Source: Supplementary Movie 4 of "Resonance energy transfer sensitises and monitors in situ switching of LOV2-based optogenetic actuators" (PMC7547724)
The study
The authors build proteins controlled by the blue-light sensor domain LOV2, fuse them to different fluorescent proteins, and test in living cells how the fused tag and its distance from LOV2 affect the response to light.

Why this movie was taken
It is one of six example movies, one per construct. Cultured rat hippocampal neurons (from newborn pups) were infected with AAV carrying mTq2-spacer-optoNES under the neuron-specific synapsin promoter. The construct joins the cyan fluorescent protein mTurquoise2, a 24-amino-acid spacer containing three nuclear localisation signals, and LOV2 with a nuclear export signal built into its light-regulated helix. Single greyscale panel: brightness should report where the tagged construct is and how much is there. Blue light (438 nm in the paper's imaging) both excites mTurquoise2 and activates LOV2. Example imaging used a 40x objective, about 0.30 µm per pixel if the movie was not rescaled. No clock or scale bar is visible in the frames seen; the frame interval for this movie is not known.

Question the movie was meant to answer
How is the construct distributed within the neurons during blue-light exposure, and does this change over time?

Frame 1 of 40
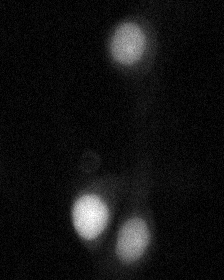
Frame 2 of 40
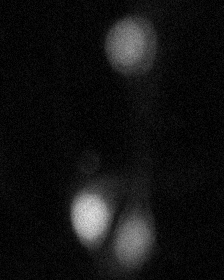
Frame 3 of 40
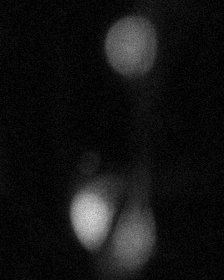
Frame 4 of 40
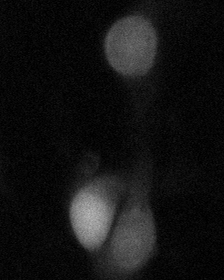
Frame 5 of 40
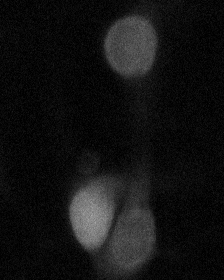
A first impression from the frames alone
The most heavily loaded neuron loses little nuclear protein at first, then reaches the same balance as the upper neuron. Seen: between frames 1 and 3 the dimmer nuclei lose a large share of their signal, while the brightest nucleus fades more gently. It reverses contrast at about frames 7-8, against about frame 5 in the others, and later matches the upper neuron's nucleus-to-rim ratio. Established: nuclear export through CRM1 is carrier-mediated and can saturate. Inference: simple first-order export would give the same fractional loss at every load, so a lower early fractional loss suggests a transport ceiling. The equal end ratio needs care, because a ceiling on export alone should also leave a heavily loaded cell more nuclear. It fits better if import saturates in parallel, or if the load delays export in another way. Only three cells are clear, and the centre of the brightest nucleus is near white in frame 1, so clipping could hide part of its first loss.

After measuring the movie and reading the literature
Brighter neurons clear light-triggered nuclear protein more slowly
In all five measurable movies (14 neurons), the neuron with the brightest nucleus emptied it most slowly under blue light; whether the heavy protein load causes the delay was not tested.

The first reader's observation is real. When blue light uncovers the export signal, the brightest of three neurons lags: from frame 1 to 3 its nucleus loses 15% of its signal, against 27% and 28%, and it reverses contrast at frame 7-8 rather than 5-6. Clipping is negligible. The lag also lasts: frames 4-40 alone give 0.27 per frame against 0.41 and 0.36. Its final nucleus-to-rim ratio matches the upper neuron (0.68, 0.67), not the lower right (about 0.57).

It repeats. The brightest nucleus is slowest in 5 of 5 testable movies; across 14 cells the brighter of a pair is slower in 12, faster in 1 and tied in 1. Movie 2 could not be tested. The within-movie slope is -0.73 (p=0.002). The limit is that the brightest cells carry the result: among the 7 comparable dimmer cells the slope is similar but not significant (p=0.54).

The cause is untested. These movies contain no change of transporter or load and no nuclear height. A saturated transporter should lose a fixed amount per frame, and that holds in the main movie and Movie 1 but not in Movies 3, 5 and 6. A simple ceiling set by what remains in the nucleus should lift as the nucleus empties; it fits clearly worse than a separate rate per cell in 3 of 5 movies. Saturable export with return of exported protein does as well or better in 3 of 5, worse in 2. Straighter decay in the bright cell, another prediction, is clear only in the main movie. The brightest cell ends most nuclear in 4 of 5 movies (trend p=0.08), so the equal end balance is not general.

The main rival, nearly as likely, is that brighter cells differ in pores, thickness, type or health. Projected nuclear area and starting ratio do not predict rate (p=0.45 and 0.80), but height remains unknown. The nearest opened paper, PMC8313864, found variable, correlated import and export rates with no relation to expression, which counts against a general load effect.

The source paper does not report this. It removes very bright and dim cells and averages fields; Fig. 1 and Supplementary Figs. 5-9 show examples, designs or means. LEXY's inventors showed that an anchored LEXY can sequester CRM1, so overload is plausible. Confocal volumes with added CRM1 or importin, and a dim second cargo in the same cells, would decide it.

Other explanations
1) Cell differences that co-vary with brightness (pore number, nuclear height, cell type, health), about 40%. For: decay curves keep similar shape after scaling time; taller nuclei look brighter in widefield and have less surface per volume (inference); PMC8313864 found variable rates, import and export correlated within a cell, and no relation to fluorescence. Against: projected nuclear area does not predict rate (p=0.45) or brightness (p=0.85), nor does initial nucleus/rim ratio predict rate (p=0.80). Height is untested, and Movie 1 areas include soma. 2) Clumping, dimerisation or a light-blind (flavin-lacking) fraction at high expression, about 8%. For: brightest cell ends most nuclear in 4 of 5. Against: fitted plateau fraction does not follow load (p=0.67); the clumped Movie 6 cell was fast for its load. 3) Display compression or clipping, about 3%: clipped pixels excluded and late frames alone still slow. 4) Normalisation, bleaching or tag photophysics, about 4%: common gain cancels in nuclear fractions; seen in mTq2 (2 movies), mScarlet (2) and YPet (1), though only 1 cell is brightest per movie. 5) Light dose differences, about 3%: 333 umol/m2/flash is on the flat part of the spacer constructs' curves and main-movie slow and fast cells adjoin. This is weaker for Movie 3, whose no-spacer mScarlet ED50 is about 160.

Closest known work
Nearest: PMC8313864 (opened by keyword): optogenetic release measures YAP1, TAZ and mCherry shuttling in HaCaT cells; same: single-cell transport rates, high variability, import and export correlated within a cell; differs: it reports NO relation of rates to expression. What is left as new: a brightness-rate association for a light-uncaged export signal in 14 neurons, without proven cause. PMC4748110 (opened by keyword): original LEXY, half-time under 1 min; chromatin-anchored LEXY sequesters CRM1 enough to inhibit export of another cargo, so overload is plausible; passages read show no rate against expression. PMC8387026 (opened by keyword): iLEXY, half-time below 30 s; no load dependence in passages read. PMC7375812 (opened by keyword): large-cargo import, mono-exponential, with controls for limiting factors; cites Timney 2006 on competition in import, which I could not find or open.

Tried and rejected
Clipping (9 pixels; excluded, no change). Display compression (late frames still slow). ROI choice (5, 8, 11 px: slopes -0.74, -0.73, -0.71). One shared first-order rate (main rms 3.08 v 1.08; worst or equal-worst model in all 5 movies). Instantaneous nuclear Michaelis-Menten without return (clearly worse in main, Movies 3 and 6; ties free rates in Movies 1 and 5). Equal absolute initial loss as a general rule (holds in 2 of 5). Straighter decay in bright cells (clear in 1 of 5). Equal end balance as a rule (brightest most nuclear in 4 of 5). Nuclear area and initial ratio as predictors (p=0.45, 0.80). Dimmer cells alone: not significant (7 cells, p=0.54). Soma segmentation failed in Movie 1, so soma size was not tested. Movie 2 excluded.

